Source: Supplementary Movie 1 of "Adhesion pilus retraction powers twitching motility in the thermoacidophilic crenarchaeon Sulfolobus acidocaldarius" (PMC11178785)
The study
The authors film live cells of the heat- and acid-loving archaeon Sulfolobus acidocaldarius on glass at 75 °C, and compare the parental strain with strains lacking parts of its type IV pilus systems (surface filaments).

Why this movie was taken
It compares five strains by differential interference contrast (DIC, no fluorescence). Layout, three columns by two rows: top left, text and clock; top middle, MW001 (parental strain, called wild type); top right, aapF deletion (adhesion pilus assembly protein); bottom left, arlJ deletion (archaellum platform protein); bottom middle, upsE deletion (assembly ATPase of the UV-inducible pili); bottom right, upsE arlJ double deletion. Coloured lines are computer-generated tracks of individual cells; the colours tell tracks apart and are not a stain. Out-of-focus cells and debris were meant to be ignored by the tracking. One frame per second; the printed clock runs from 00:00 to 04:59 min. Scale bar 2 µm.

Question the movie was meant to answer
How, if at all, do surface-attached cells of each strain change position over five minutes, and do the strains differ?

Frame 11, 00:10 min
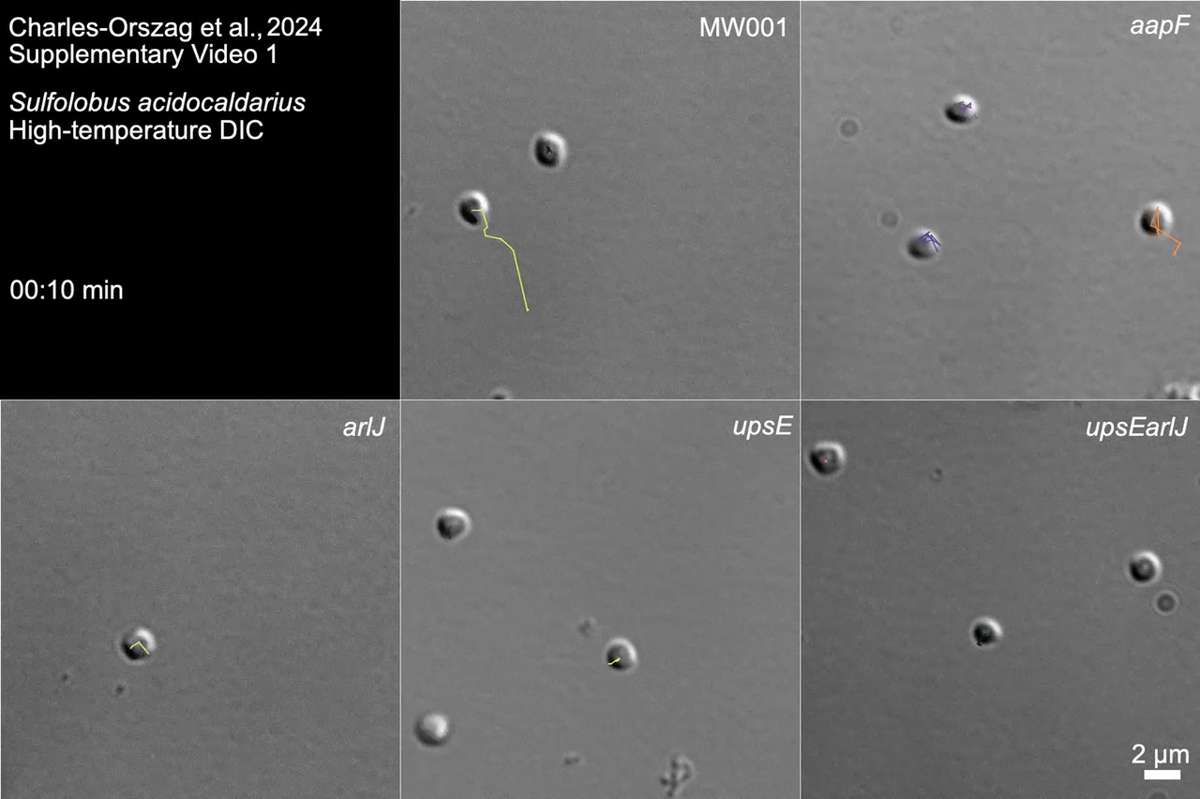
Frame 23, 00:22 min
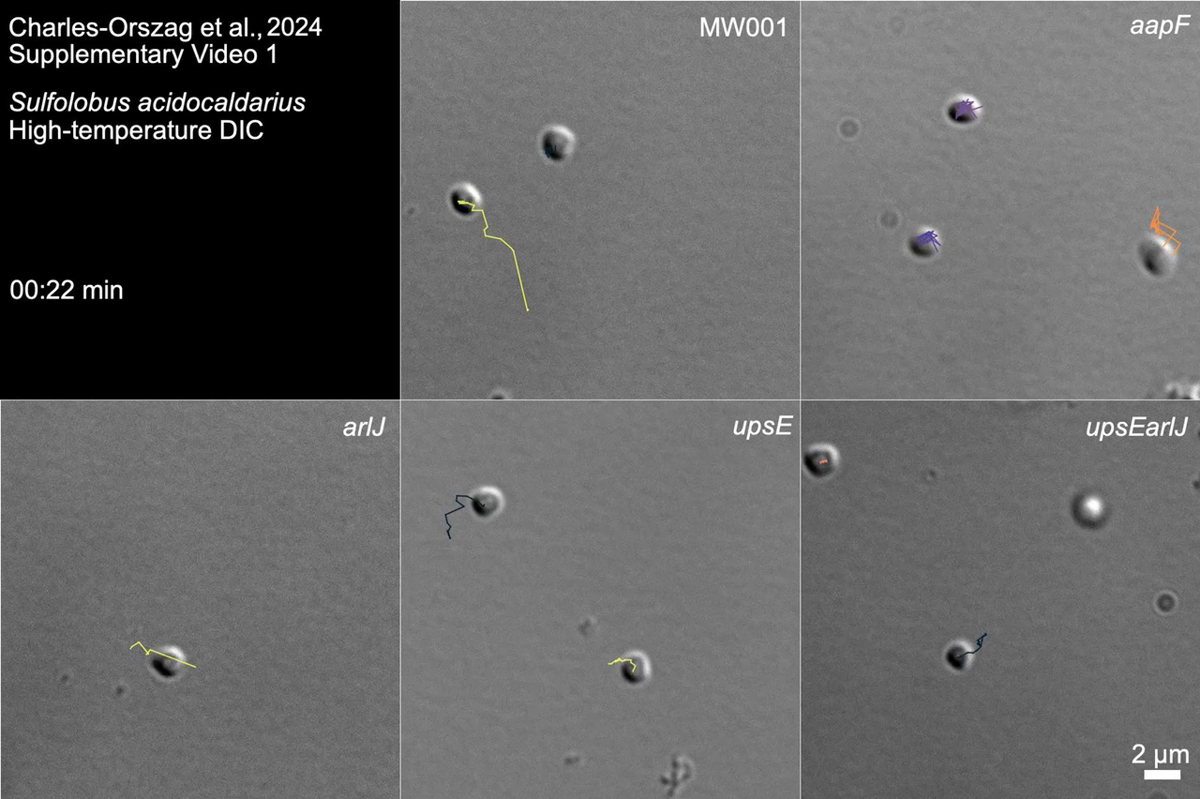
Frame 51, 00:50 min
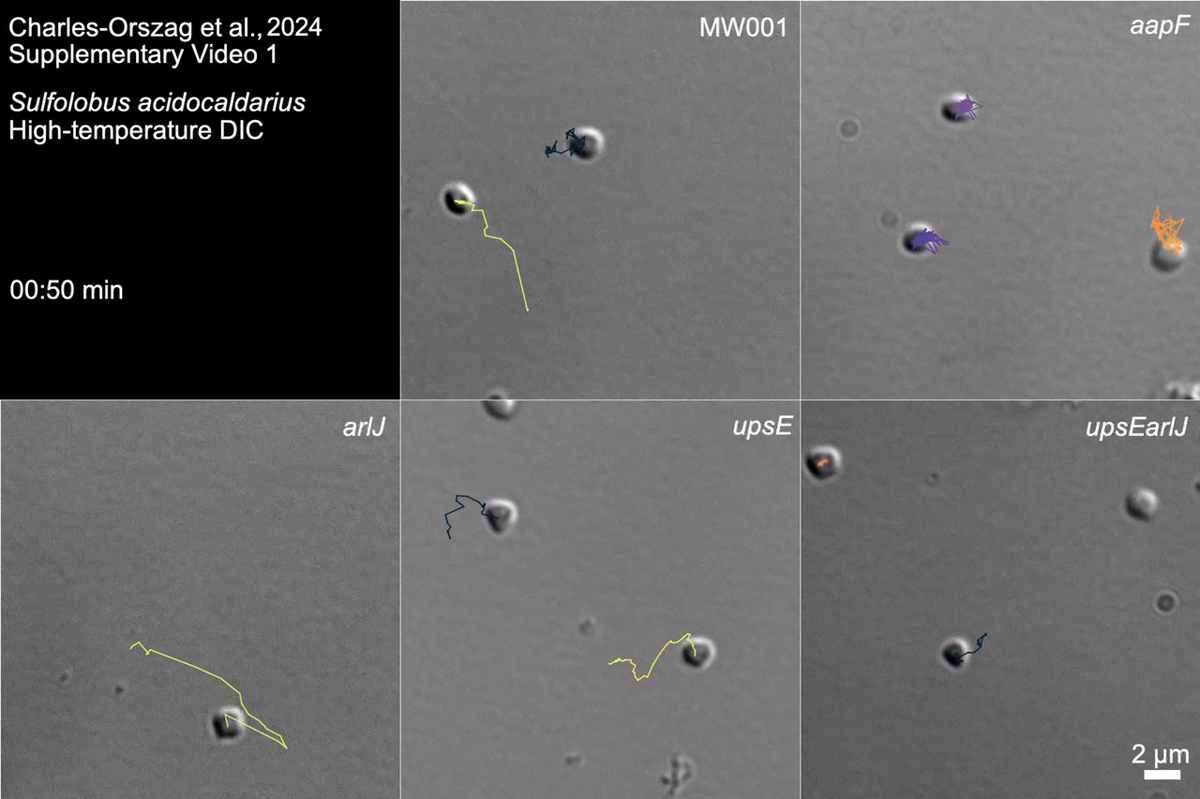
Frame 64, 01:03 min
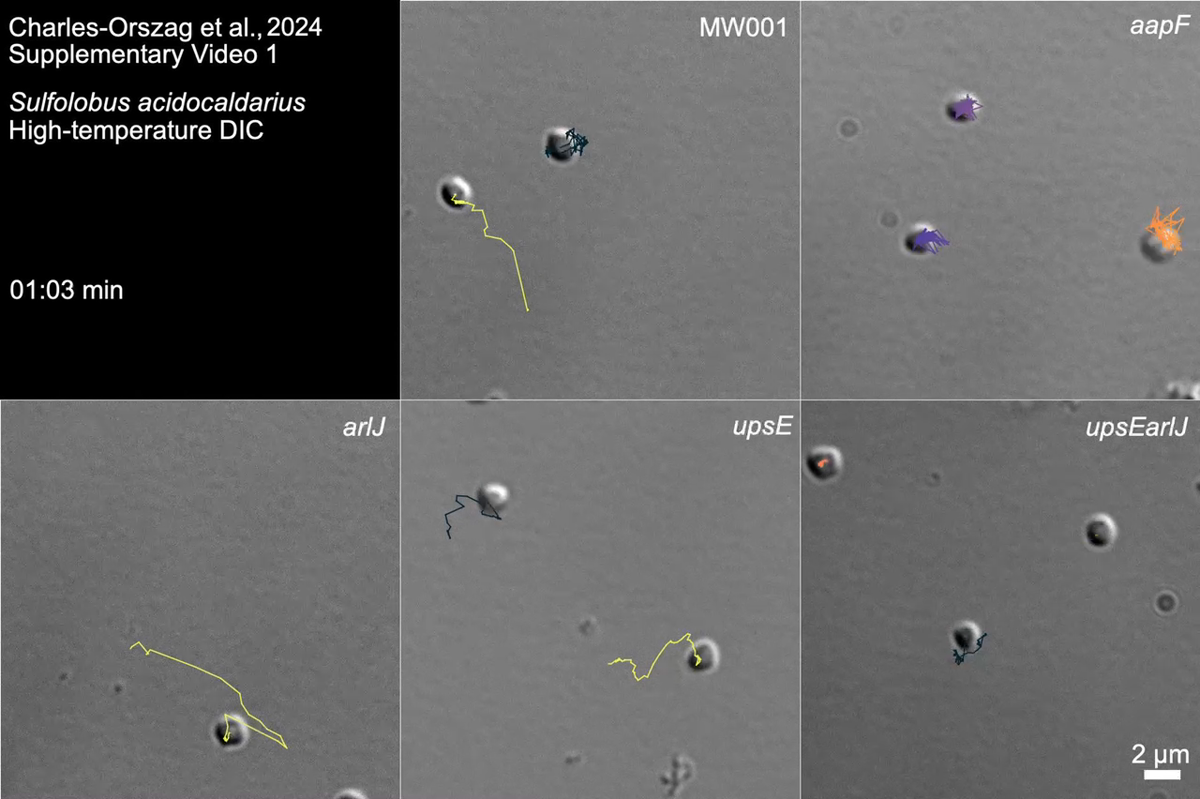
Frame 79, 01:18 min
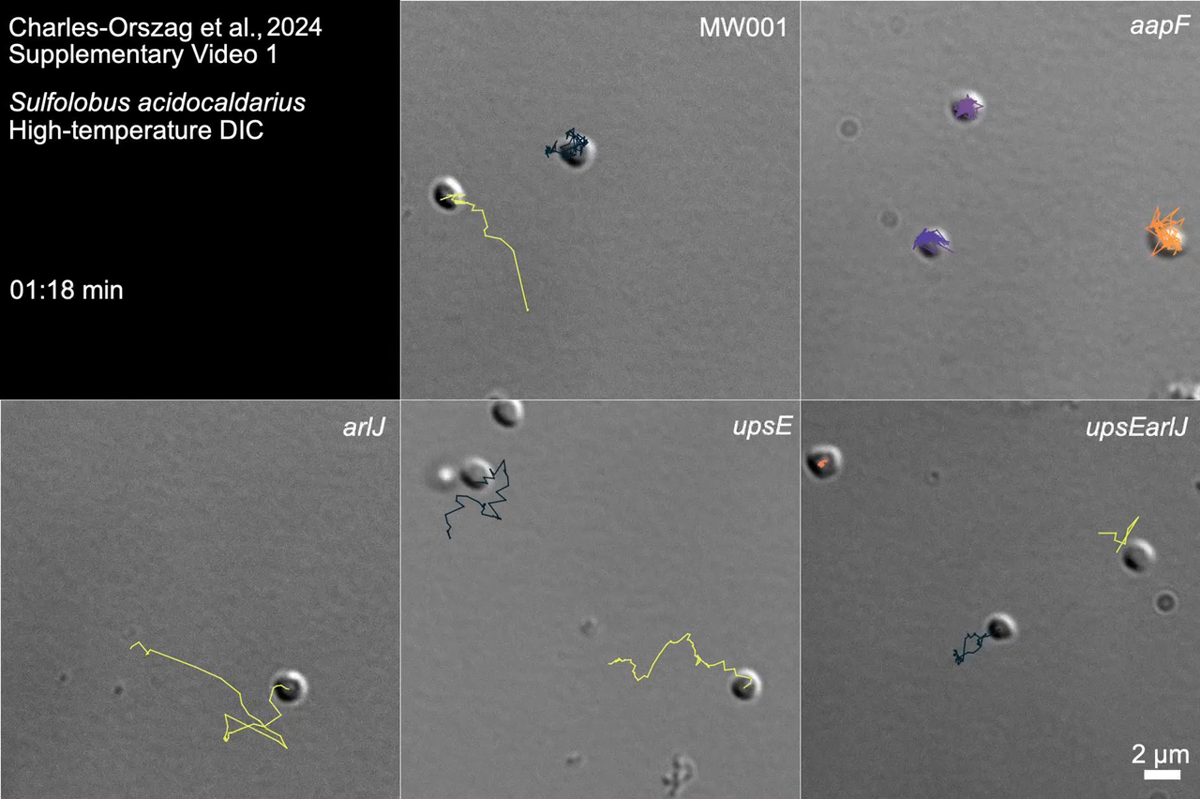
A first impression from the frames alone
Cells without AapF swing fast but stay confined in patches of different size and orientation. Frames: the three aapF cells keep jittering for five minutes and finish near their starts. The upper cell fills a small compact patch. The lower cell fills a flattened, arc-like patch and flips between its ends. The third, at the field edge, fills a larger patch stretched along a roughly perpendicular axis and blurs repeatedly. Inference: each cell hangs on one or more passive tethers of different length. A stretched patch would fit two anchors or a hinge rather than a single free tether, and differing axes argue against flow. Known: Ups pili, archaella and thin threads may all still be present, so the tether could be any of them. This separates holding on from travelling, so the aapF defect need not be simple loss of adhesion.

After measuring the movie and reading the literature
Cells without adhesion pili wobble on a leash
Three of three filmed archaeal cells that cannot build adhesion pili stayed at fixed places on the glass for five minutes while jiggling rapidly, as thermal motion on a short leash would give; what the leash is, and why two of the patches are stretched, was not tested.

Sulfolobus acidocaldarius crawls over hot glass by pulling on adhesion (Aap) pili. The first reader noticed that cells lacking AapF are not free: they jitter in patches of differing size and shape. I asked whether that is real, what holds them, and whether it is new. The cause is untested: no filament was seen or removed, and flow at the glass was not measured.

The confinement is real in 3 of 3 cells. With a tracker tested on pasted cells under the same overlay, mean square displacement is flat from 1 to 150 s (exponents 0.05-0.09) and patch centres barely drift, though the patches widen slightly. They measure 0.19 x 0.13, 0.52 x 0.15 and 0.81 x 0.46 um (sd), and steps are uncorrelated between cells, which excludes stage shake. Some details need correcting. The two large patches differ in axis by 39 degrees and are not perpendicular. The upper cell's slight elongation follows the DIC shear direction. The lower cell's patch is nearly a straight bar; only the edge cell's is a clear crescent.

Thermal motion on a leash is enough for 2 of 3 cells: their relaxation implies diffusion of 0.28 and 0.40 um2/s, below the 0.84 um2/s estimated for a free sphere of cell size, as a nearby wall would produce. The upper cell moves too fast for one frame per second.

Differing axes do not rule out flow. Two objects passing above the glass at 3-7 um/s headed left or lower left, and the edge cell's crescent bulges downstream, as one tether pinned upstream would make it. The pooled aapF plot looks elongated along one diagonal. The lower cell goes against flow: its orientation is 40-55 degrees off and its patch too narrow and straight, so two anchors or a hinge remain possible there.

The core finding belongs to the source paper. It says aapF cells wobble around a fixed point and calls trajectories subdiffusive or tethered, prints these very cells in Fig. 1b and a 'tethered' peak in Fig. 1k, and plots their high median speed. It also proposes archaella or threads as the hold. Only 46.2% of its 222 aapF cells moved less than 2 um, so three cells cannot speak for all. Confined Brownian motion of tethered bacteria is known, and cells left with threads only keep 25% adherence.

Movie 6 shows similar compact patches in aapA, aapB and aapX; no other movie shows aapF. Only patch shape is left. The deciding test is many aapF cells, flow reversed, and labelled filaments: a flow-shaped patch should flip, a two-anchor patch should not.

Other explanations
1. Two anchors or a hinge: the lower cell (1 of 3) fits this better than flow, about 45% for that cell; unnecessary for the edge cell. Untested: no filament is visible in DIC.
2. Single free tether without flow: predicts a round patch; compatible with the upper cell, not with the other two.
3. Active swinging by Ups pili or a rotating archaellum: about 10-15%. Amplitude and relaxation of 2 of 3 cells fit thermal motion; sub-second motion would be missed, so this is not excluded.
4. Stage shake, tracker or overlay artefact: rejected for the confinement (debris, uncorrelated steps, injection test). DIC shear may explain the upper cell's elongation.
5. Cells resting by direct body contact without a filament: not excluded for the upper cell (range about 1 um); unlikely for the edge cell, which ranges over 3.85 um and keeps losing focus.

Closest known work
Nearest, opened: PMC11178785 (source): same cells, same observation, same tether candidates. Left as new: only the patch-shape measurements of three cells.
PMC5491521 (opened, passages): bacteria on glass show confined Brownian motion through multiple reversible tethers, MSD exponent well below 1; other organisms, mostly under 250 nm amplitude.
PMC9715654 (opened, passages): threads reach several microns, and it cites a mutant lacking archaella, Aap and Ups pili that keeps 25% adherence; supports threads as a possible tether, no live tracking seen in the passages.
PMC11607397 (not opened, abstract only): structures of S. acidocaldarius filaments. The Henche paper on hyperarchaellation was not opened and is known here only through the source.

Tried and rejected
Energy-centroid tracking of aapF cells: biased by the overlay, replaced. Circle fit for the lower cell: no better than a line. Skewness across the edge patch: point estimate fell outside its bootstrap interval, not used. Focus versus position in the first 60 frames: weak correlations only (0.33 or less), so no support for a hemispherical swing. Axis statistics from Movie 6 overlays: line width comparable to the compact patches, qualitative only. Literature searches for anisotropic or hinged tethering of pilus-bearing cells returned nothing closer.

